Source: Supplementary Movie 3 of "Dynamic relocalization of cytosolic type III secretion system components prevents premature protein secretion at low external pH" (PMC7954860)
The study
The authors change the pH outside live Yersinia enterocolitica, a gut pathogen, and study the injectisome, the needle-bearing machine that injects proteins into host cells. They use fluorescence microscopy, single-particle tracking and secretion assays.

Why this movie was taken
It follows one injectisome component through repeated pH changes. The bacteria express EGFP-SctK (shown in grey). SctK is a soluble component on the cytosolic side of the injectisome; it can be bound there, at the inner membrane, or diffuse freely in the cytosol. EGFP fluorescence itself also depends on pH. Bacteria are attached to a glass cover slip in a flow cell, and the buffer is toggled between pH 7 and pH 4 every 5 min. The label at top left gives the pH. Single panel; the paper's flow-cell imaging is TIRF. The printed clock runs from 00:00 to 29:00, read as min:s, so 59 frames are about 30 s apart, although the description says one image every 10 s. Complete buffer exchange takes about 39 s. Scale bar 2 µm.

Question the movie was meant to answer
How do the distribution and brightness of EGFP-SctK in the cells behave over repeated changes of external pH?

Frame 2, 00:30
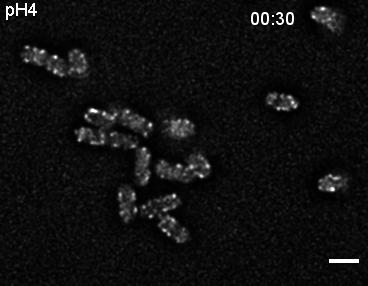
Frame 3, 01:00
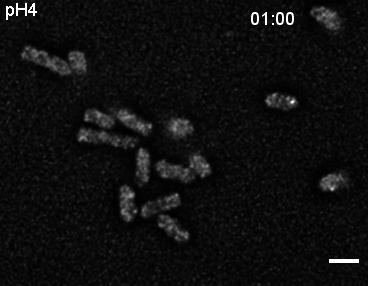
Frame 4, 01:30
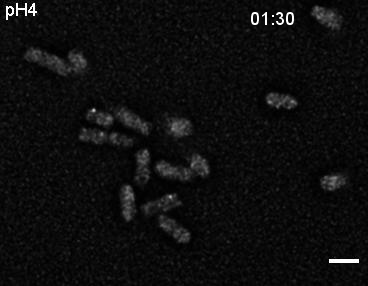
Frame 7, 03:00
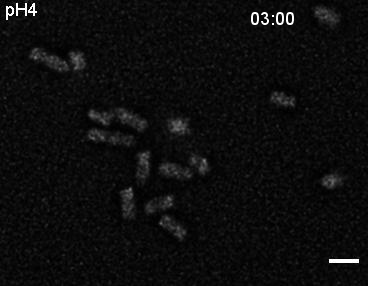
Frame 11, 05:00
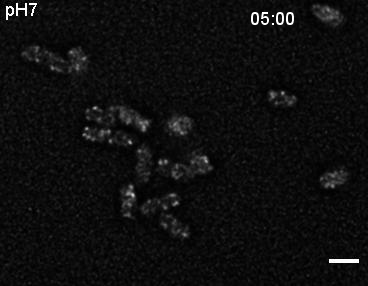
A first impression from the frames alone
Docked SctK seems to let go later in each acid round, while re-docking stays fast. Seen: in round 1 foci are mostly lost one image after the pH 4 label appears (01:00). In round 2 (label from 09:30) many foci are still visible at 10:30 and release is clear only at 11:00-11:30. In round 3 (label by 19:30) sharp foci persist at 20:30 and a few at 21:30. Foci return about 30 s after the pH 7 label in rounds 1 and 2 and about 60 s after it in round 3. Whole-cell dimming, an internal sign that acid has arrived, also precedes loss of contrast by longer in rounds 2 and 3 than in round 1. Slower delivery alone would shift dimming and release together, so this may be history dependence: rebuilt machines hold SctK more firmly, or the periplasm acidifies more slowly after a first exposure. Limits: one field, labels only approximate, low signal in later rounds, and periplasm and cytosol may acidify at different rates.

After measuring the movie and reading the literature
Later acid release, but the first round is mistimed
Bright spots of an injection-machine protein do fade later after the acid label in the second and third rounds than in the first, but the first acid arrival cannot be timed in this one movie, so whether the bacteria carry a memory of acid stays undecided.

SctK sits on the cytosolic side of the Yersinia injectisome and leaves it when the outside turns acid. The first reader saw it leave later after each acid label and suggested that cells keep a memory of the first exposure.

What could not be tested comes first. The true arrival of the first acid cannot be timed, no other movie has a second round, and no pH sensor was present. Cause and mechanism are therefore open.

What is seen, in one field of 11 cell objects: half of the focus contrast is gone about 0, 93 and 117 s after the label in rounds 1-3. Round 2 is later than round 1 in 8 of 9 fitted cells and round 3 later than round 1 in 10 of 10. Fainter images do not cause this. Foci fade after the cell dims in 0 of 10 cells in round 1, but in 9 of 10 and 10 of 10 later. The reader was right about that order. Re-docking is not always fast: about 47 s in round 3 against 14-19 s, with a focus-like jump at the start of the second return.

The first round is a poor reference. Its acid block is labelled for 8 frames where later complete blocks have 10. The empty background, which drops with acid in every round, is already partly acid in the only pH 7 frame and then falls slowly, while round 2 is a sharper step. Its fitted time in round 1 is unconstrained on the early side. First-exposure cells elsewhere are not that fast: SctQ counts halve at about 80 s and SctK foci are still bright at 50 s. One Movie 4 cell agrees at about 70 s, but three weaker overlay measurements give only 30-45 s.

My preferred account is a mistimed, slowly rising first acid front, at about 55%. Release happens between pH 4 and 5, the range where cytosolic EGFP also loses most of its light, so a slow ramp could let foci go before cells dim. That is inference.

Three results go against it. A plain shift cannot reverse the order of events. Lag after acid remains shorter in round 1 even at the earliest fitted arrival, about 0.8 frames against 2.4 and 2.7. And round 3 is still later than round 2 in 8 of 10 cells after correction. A real effect of first exposure, on release or on how fast the cytosol acidifies, is thus not excluded.

The source paper is the nearest work; it says only that cycling is reversible, and no figure opened shows repeated rounds. Naive and pre-exposed cells under one dyed acid step would decide.

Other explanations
1. First exposure changes release (SctK held longer, or slower periplasmic/SctD response): about 20%. For: 8 of 9 and 10 of 10 cells later than in round 1; residual lag after the clock. Against: naive SctK and SctQ elsewhere are not as fast as round 1; one baseline frame; one field. Mechanism untested.

2. First exposure makes the cytosol acidify sooner, so dimming moves ahead of release: about 15%. For: diffuse dimming trails the raw clock by 1.62, 0.26, 0.10 frames. Against: in round 1 released SctK fills the cytosol and hides dimming; using the whole-cell mean the change is only 0.88, 0.42, 0.42; no pH sensor in the movie.

3. Focus and bleaching: about 10%. Focus-like step at frames 29-30 and higher contrast afterwards affect round 3; they cannot explain round 2.

4. Slow delivery alone with correct labels: insufficient, about 0.7-1.2 of a 3-4 frame delay.

5. Low signal: tested and rejected.

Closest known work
PMC7954860 (source; opened): nearest. Same protein, shift and movie; reports reversible cycling and 1-2 min kinetics. Left as new: only the round-by-round timing and the dimming/release order, in one field.
PMC12603124 (opened, passages): SctD exchanges with half-time about 177 s and SctQ about 56 s; cites acid-driven SctD release; no repeated acid rounds in passages read.
PMC6753693 (opened, passages): secretion restarts within about 5 min after a calcium stop, similar to first activation; calcium and secretion, not acid and docking.
PMC5490264, PMC4295842, PMC4694651, PMC5686162, PMC2851621: abstracts or openings only, not opened.
Searches 19-22, 29, 30 returned no study of SctK over repeated acid rounds.

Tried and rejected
Low signal: degradation test, delays unchanged. Spliced or duplicate frames: none found; shifts between frames 1-4 under 0.4 px, which does not exclude a pause. Saturation: at most 17 pixels per frame from frame 2 on; frame 1 not counted. First per-cell half-times by crossing replaced by step fits. Pooled Movie 4 overlay contrast: weak over the bright-field layer; its fits (frames 9-10) are reported as counter-evidence. Movie 5 contrast falls as diffuse signal rises, so not used for re-docking. My earlier statement that rounds 2 and 3 are alike is narrowed: pooled lags are close, but 8 of 10 cells are later in round 3.

